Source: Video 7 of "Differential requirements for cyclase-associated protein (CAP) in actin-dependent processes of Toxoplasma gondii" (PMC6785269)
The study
The authors ask what cyclase-associated protein (CAP) does in Toxoplasma, an intracellular parasite that divides inside a vacuole in its host cell. One part tests whether parasites sharing a vacuole exchange protein, using fluorescence recovery after photobleaching (FRAP): one parasite is bleached with a laser, then its fluorescence and that of its neighbours are followed.

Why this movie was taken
The vacuole also contains an intravacuolar network (IVN) of tubule-like structures, a possible route between parasites. This vacuole holds RH ∆ku80 ∆gra2 parasites, in which the IVN fails to form; CAP is not deleted. The parasites express mCherry as the reporter protein, shown in grey. They were grown in human foreskin fibroblasts for about 20 h; vacuoles of eight parasites were chosen. Single panel, live confocal imaging at 37°C, one image per second for about 2 min; the printed clock runs from 00:00 to 01:59 (min:s). One parasite is bleached with a 561 nm laser at 3 s; the text does not say which. Scale bar 5 µm.

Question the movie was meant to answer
Without the IVN, how does fluorescence change over time in the bleached parasite and in each of the others?

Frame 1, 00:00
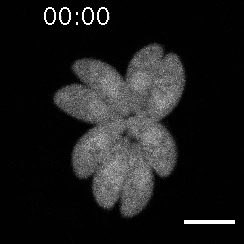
Eight Toxoplasma tachyzoites share this vacuole as a rosette, the product of three rounds of division from one invader. Each division (endodyogeny) builds two daughters inside a mother. In other work, the daughters stay joined at their basal poles through a residual body, with actin helping to maintain that link and synchronise division. Here all eight cells converge on a common centre, with their free, probably apical, ends pointing outward.

The mCherry reporter is soluble, so it fills each parasite and can move wherever the cytoplasm is continuous. The brighter rounded patch within several cells is probably the nucleus, which small soluble proteins can enter, while the dimmer areas are probably organelles that exclude it. The vacuole space and host cell show almost no signal, so the reporter is held within the parasites.

Without GRA2 the IVN tubules do not form, which removes one candidate route between cells. If bleaching one parasite is followed by its recovery and matching losses in neighbours, protein must travel another way, most plausibly through basal connections. If it stays dark, the IVN may be needed.

This is the pre-bleach state: all eight parasites carry broadly similar mCherry levels. Their signals merge at the centre, but this image cannot show whether their cytoplasm is joined there.

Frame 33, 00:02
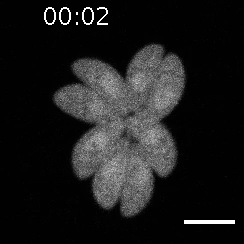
The vacuole did not visibly change: all eight parasites hold their mCherry levels and their places in the rosette over these two seconds, with only pixel noise differing between images. Imaging alone is therefore not noticeably bleaching the reporter on this short scale, so a sudden loss confined to one cell after the 3 s pulse could be attributed to the laser.

A steady signal does not mean that the protein is still. Soluble mCherry probably diffuses across a parasite within about a second, and if the cytoplasms are joined it could also be passing between cells now. Because neighbours hold similar concentrations, movement in each direction would cancel and leave no trace. Bleaching one cell will break that balance and make any net flow visible. The parasites also stay in place, so later changes in brightness can be followed cell by cell.

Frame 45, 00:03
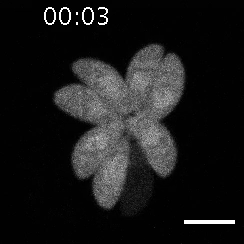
The laser has destroyed about 80% of the mCherry fluorescence in one parasite, setting up a steep gradient between it and its seven siblings. The loss extends from its free end to its narrow basal end, with no bright nuclear patch left, as expected if the pulse covered most of the cell and soluble mCherry mixed quickly within it. The protein itself is probably still there but no longer fluoresces, and the cell keeps its shape and place.

Both flanking parasites stay bright right up to their borders with the dark cell, so their cytoplasms are not freely open to it along their sides. The one lying against its free half has nevertheless lost about 5% across its whole cytoplasm at once, probably because the edge of the pulse clipped it; very fast donation could look the same. Any basal connection must be narrow enough that one second of exchange moves only a few per cent of a cell's reporter.

The faint signal left in the bleached cell, stronger toward its base, could be unbleached reporter, early inflow or blur from neighbours; one image cannot tell. Recovery spreading from the base would support inflow, although diffusion within the cell may be too fast to show such a front.

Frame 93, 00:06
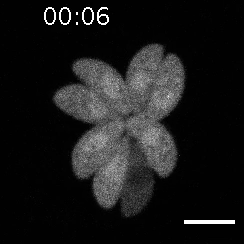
The bleached parasite is already regaining fluorescent mCherry, doubling from about 20% to 40% of its starting level in three seconds, though it is still much dimmer than its siblings. New synthesis cannot explain this, because fluorescent proteins take minutes to tens of minutes to mature (PMC5802385), and in other work a wholly bleached vacuole stayed dark for 3 min (PMC6372287). Inflow from siblings is the likely source, and with the IVN absent it would have to use another route, probably the basal connection.

Both the basal and free ends have brightened at similar rates, while a rounded region mid-cell lags. That region is probably the nucleus, the brightest patch in the siblings, refilling slowly because mCherry must cross nuclear pores. Spontaneous recovery of laser-darkened mCherry should brighten the nucleus too, so the lag favours inflow through the cytoplasm. An organelle that excludes the reporter could also look dark. The lack of a front advancing from the base fits diffusion within the cell outpacing entry.

No single sibling shows an obvious loss, but all seven have slipped a few per cent below their starting level. Summed over the eight cells, fluorescence has not changed since the pulse, so the recovering cell's gain is being paid for by its siblings.

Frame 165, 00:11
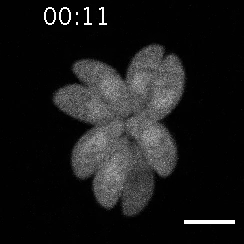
The bleached parasite keeps gaining fluorescent mCherry, reaching about 60% of its starting level, as continued net inflow from its siblings would produce. Both its narrow basal part and its free end have brightened steadily, yet it remains dimmer than the others. The rise goes on for several seconds, much longer than mixing within one cell should take, so a narrow connection between cells is probably the limiting step.

The rounded mid-cell region has also brightened but still lags, consistent with a nucleus refilling slowly from the surrounding cytoplasm.

The donation is shared: all seven siblings have lost between about 4% and 8%, and those across the rosette have lost as much as the two flanking cells. The sibling beside the bleached cell's free half looks slightly dim, but most of its loss came in one step with the pulse and it has since faded more slowly than the distant cells, so nothing marks it as a special donor. The sum over the eight cells is unchanged since the pulse, which fits redistribution and leaves little room for bleaching by imaging. Lying side by side therefore does not decide who gives; a common basal junction would serve all seven alike.

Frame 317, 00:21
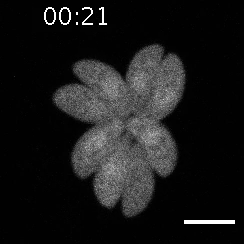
The bleached parasite is converging on all seven siblings, as expected if mCherry is flowing down a shrinking gradient from a pool they all share. It has brightened along its whole length to nearly 80% of its starting level, about 15% dimmer than its siblings relative to where each began. Toward their bases it and the flanking sibling beside its free half now look almost equally bright and hard to tell apart.

The siblings have fallen together, each now about 7 to 9% below its starting level, whether or not it touches the bleached cell. The other flanking parasite still stands out along its border with the bleached cell, but it has lost as much as the rest, so that visible edge reflects the remaining difference in brightness and does not show that exchange with it is slow. The sum over the eight cells has held since the pulse, so the siblings' decline is donation and hardly at all imaging bleaching.

The mid-cell region has caught up with the cytoplasm around it, supporting slow nuclear refilling. It still lacks the bright patch seen in the siblings, so the nucleus has probably not reached equilibrium. With no IVN expected here, substantial transfer evidently does not require that network.

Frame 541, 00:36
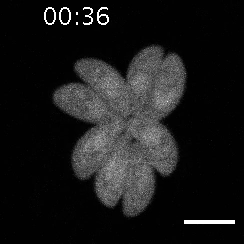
The bleached parasite has almost evened out its mCherry with its siblings, and net transfer is slowing as the difference driving it shrinks. It gained only about a tenth of its starting level over these 15 s, against about four tenths in the first 8 s after the pulse, as expected for diffusion through a narrow connection; active pumping would not need to stop near equality.

The bleached cell's mid-cell region, the last to recover, is now brighter than the surrounding cytoplasm, much like the patches in its siblings. This supports the reading of a nucleus refilling slowly through its pores, and argues against an organelle that excludes mCherry.

All eight cells are settling at close to nine tenths of their starting level. That is the level expected when one cell's lost fluorescence is spread over eight: two cells sharing alone would have stopped near six tenths while the other six stayed full. The flanking parasites have dimmed no more than the distant ones, so the exchange already spans the whole rosette.

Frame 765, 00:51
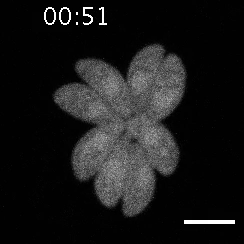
The vacuole has reached balance: the bleached parasite now matches its siblings, each at about nine tenths of its starting level. Over these 15 s it gained only another 2%, much of it in the nuclear region, whose excess over the cytoplasm is back to its value before the pulse. Individual mCherry molecules are probably still crossing in all directions, but equal traffic leaves no net change.

The rosette as a whole looks slightly dimmer than at the start because every sibling has given up about a tenth of its reporter, including parasites that do not flank the bleached one. Bleaching from repeated imaging is not the main cause: summed over the eight cells, fluorescence has stayed within about 1% of its level just after the pulse.

The probable nuclei remain brighter than the cytoplasm in the other parasites too, so these patches are a steady feature of reporter distribution. A small reporter-poor gap persists among the basal ends, so the cells do not open into one broad cytoplasmic pool in this plane; any connections are probably narrow or out of focus.

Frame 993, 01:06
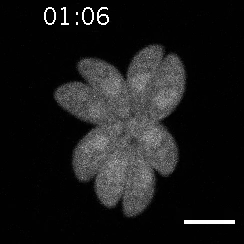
The vacuole did not visibly change in its pattern of mCherry: the bleached parasite and all seven siblings stay level, with no net gain or loss that stands out from noise. The balance follows a recovery that took place mostly within the first 20 to 30 s. The cells have no reservoir left to draw on, because the bleached cell has already equalised with the whole rosette and every sibling has paid about an equal share. No second rise is therefore expected, and none occurs.

The probable nuclei stay brighter than the cytoplasm, so exchange between these compartments also appears steady. The reporter-poor gap among the basal ends varies in contrast but does not clearly open or close. The plateau therefore gives no sign that the cells' connections are being remodelled, though it cannot reveal the connections themselves.

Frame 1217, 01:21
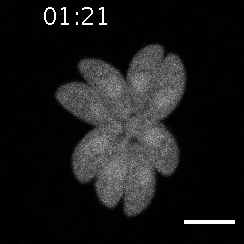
The vacuole did not visibly change: the bleached parasite stays level with its siblings, and no cell gains or loses mCherry beyond noise. The level has now held for longer than the recovery itself took. All eight cells remain close to nine tenths of where they began, within a few per cent of one another, so the rosette behaves as one connected pool at equilibrium. A cell cut off from the exchange would have stayed near its full starting level, and none has.

The parasites hold their places around the shared centre, shifting by only a few tenths of a micrometre, and their probable nuclei remain brighter than the cytoplasm. The reporter-poor gap among the basal ends looks a little sharper now, but its contrast has flickered throughout, so this is not evidence that a connection has closed.

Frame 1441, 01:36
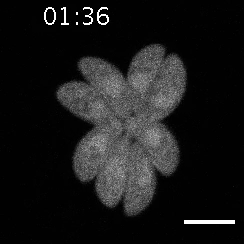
The vacuole did not visibly change: mCherry stays evenly shared among the parasites, with only noise-level flicker in brightness, and their probable nuclei remain brighter than the cytoplasm. With no gradient left to drive net flow, any continuing exchange would be invisible.

The evenness itself reports how the cells are joined. Every parasite, flanking or distant, sits about a tenth below its starting level, close to the eighth of its reporter that each would give up if one emptied cell were refilled equally by all. The small spread among them, roughly 85 to 91%, is within what slight shifts in shape and focus could produce, so unequal long-term shares cannot be claimed. Equal sharing means that each sibling has a cytoplasmic path to the bleached cell, whether directly through a common basal junction or by way of other siblings.

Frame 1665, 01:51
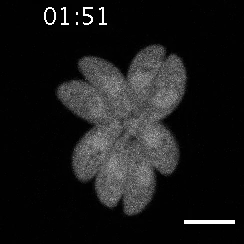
The vacuole did not visibly change: mCherry stays evenly spread across the eight parasites, their probable nuclei remain brighter than the cytoplasm, and the rosette keeps its shape. The small reporter-poor gaps among the basal ends only flicker in contrast, so they give no evidence of a connection opening or closing.

The even level has outlasted the recovery several-fold, so it looks like a stable end state. For the question asked, a parasite that lost about 80% of its fluorescence regained most of it within 20 to 30 s, while all seven siblings fell by about a tenth each, in a strain whose IVN does not form. The summed fluorescence of the eight has dropped only 1 to 2% since the pulse, which caps the contribution of imaging bleaching. The IVN is therefore not needed for this transfer, and narrow basal cytoplasmic connections remain the likeliest route, though none is resolved here. In other work, serial electron microscopy shows tachyzoites joined at their basal poles through an opening about 0.3 µm wide (PMC5477499).

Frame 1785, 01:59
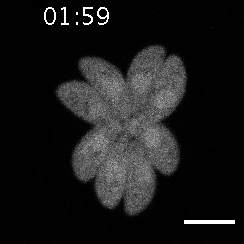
The vacuole did not visibly change in these last eight seconds: mCherry stays near its shared level, the probable nuclei remain brighter than the cytoplasm, and the small gaps among the basal ends only flicker. All eight parasites keep their shape and nearly their place, so the laser pulse caused no obvious damage to the bleached cell over two minutes.

The space around the parasites and the open clefts between free ends are still dark, as they have been throughout. mCherry is therefore not visibly leaking into the vacuole space and being taken up again, which favours direct passage between joined cytoplasms.

The final levels are even to within a few per cent, with the bleached cell at about 88% of its starting level and its siblings averaging the same. This single vacuole shows that rapid transfer among all eight cells can occur in a strain in which the IVN does not form. Whether losing the IVN changes the rate needs many vacuoles compared with parental parasites, and testing the basal route needs parasites whose connections are disrupted.

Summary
Eight Toxoplasma parasites, made by three rounds of division, share a vacuole as a rosette with their basal ends together. Soluble mCherry fills each cell, and the levels are similar at 00:00–00:02. At 00:03 the laser removes about 80% of the fluorescence from one parasite, creating a steep concentration difference. By 00:06 that cell has doubled its signal, far too soon for newly made mCherry to mature, so inflow from siblings is the likely source. It reaches about 60% of its starting level at 00:11, 77% at 00:21 and 87% at 00:36, and levels with its siblings by about 00:51. Such slowing fits diffusion through a narrow passage, probably the basal connections, which this movie does not resolve. All seven siblings fall meanwhile to about nine tenths of their starting level, while the sum over the eight cells changes by only 1 to 2% after the pulse. The dimming of the rosette is therefore mostly donation and hardly bleaching by imaging. From 00:51 to 01:59 the pattern holds. The vacuole space stays dark, which argues against visible release and re-uptake.

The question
The movie answers clearly for this vacuole. In the bleached parasite, fluorescence falls to about 20% at 00:03, recovers halfway to its plateau about 7 s later and 90% of the way in about 24 s, then stays near 88–89% to 01:59. Each of the other seven loses 9–15%, mostly within the first 30 s, whether it flanks the bleached cell or lies across the rosette. The flanking sibling beside the bleached cell's free half drops about 5% at the pulse itself, probably from spill-over of the laser, but ends level with the rest. The final level is that expected if all eight share one pool; sharing by one pair would have left two cells near 60% and six unchanged. The IVN is thus not needed for transfer. In the study's movie of a CAP-complemented vacuole (Video 5), a bleached parasite recovers with nearly the same timing, so no slowing is apparent here, though one vacuole of each cannot exclude a modest effect. In its ∆CAP vacuole (Video 6), by contrast, the bleached cell and mainly one neighbour meet near 67% while the others stay at about 94–99%, which shows what restricted sharing looks like.

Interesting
1. The probable nucleus refills late. The mid-cell region recovers with a time constant of about 14 s against about 6 s for the cytoplasm, passes the free-end cytoplasm at about 00:17 and regains its normal excess by about 00:45, suggesting that nuclear pores add a second, slower step. Fairly sure of the lag, moderately sure of its cause. A DNA marker with separate nuclear and cytoplasmic recovery curves would test it.

2. The connections seem narrow but effective. Recovery takes seconds to tens of seconds, whereas mixing within one cell probably takes about one, so the passage may be well under a micrometre wide; other work reports basal openings of about 0.3 µm (PMC5477499). Moderately sure of a bottleneck, unsure of its size here. Reporters of different sizes, with electron microscopy of the basal ends, would test it.

3. Distance and contact do not decide who gives. Siblings across the rosette lose mCherry at least as fast as the two flanking cells, as if all eight met at one basal junction and not in a chain of neighbours. Moderately sure of equal final shares, low confidence in differences in rate, since each loss is small. Bleaching known sisters and cousins after following their divisions, over many vacuoles, would test it.

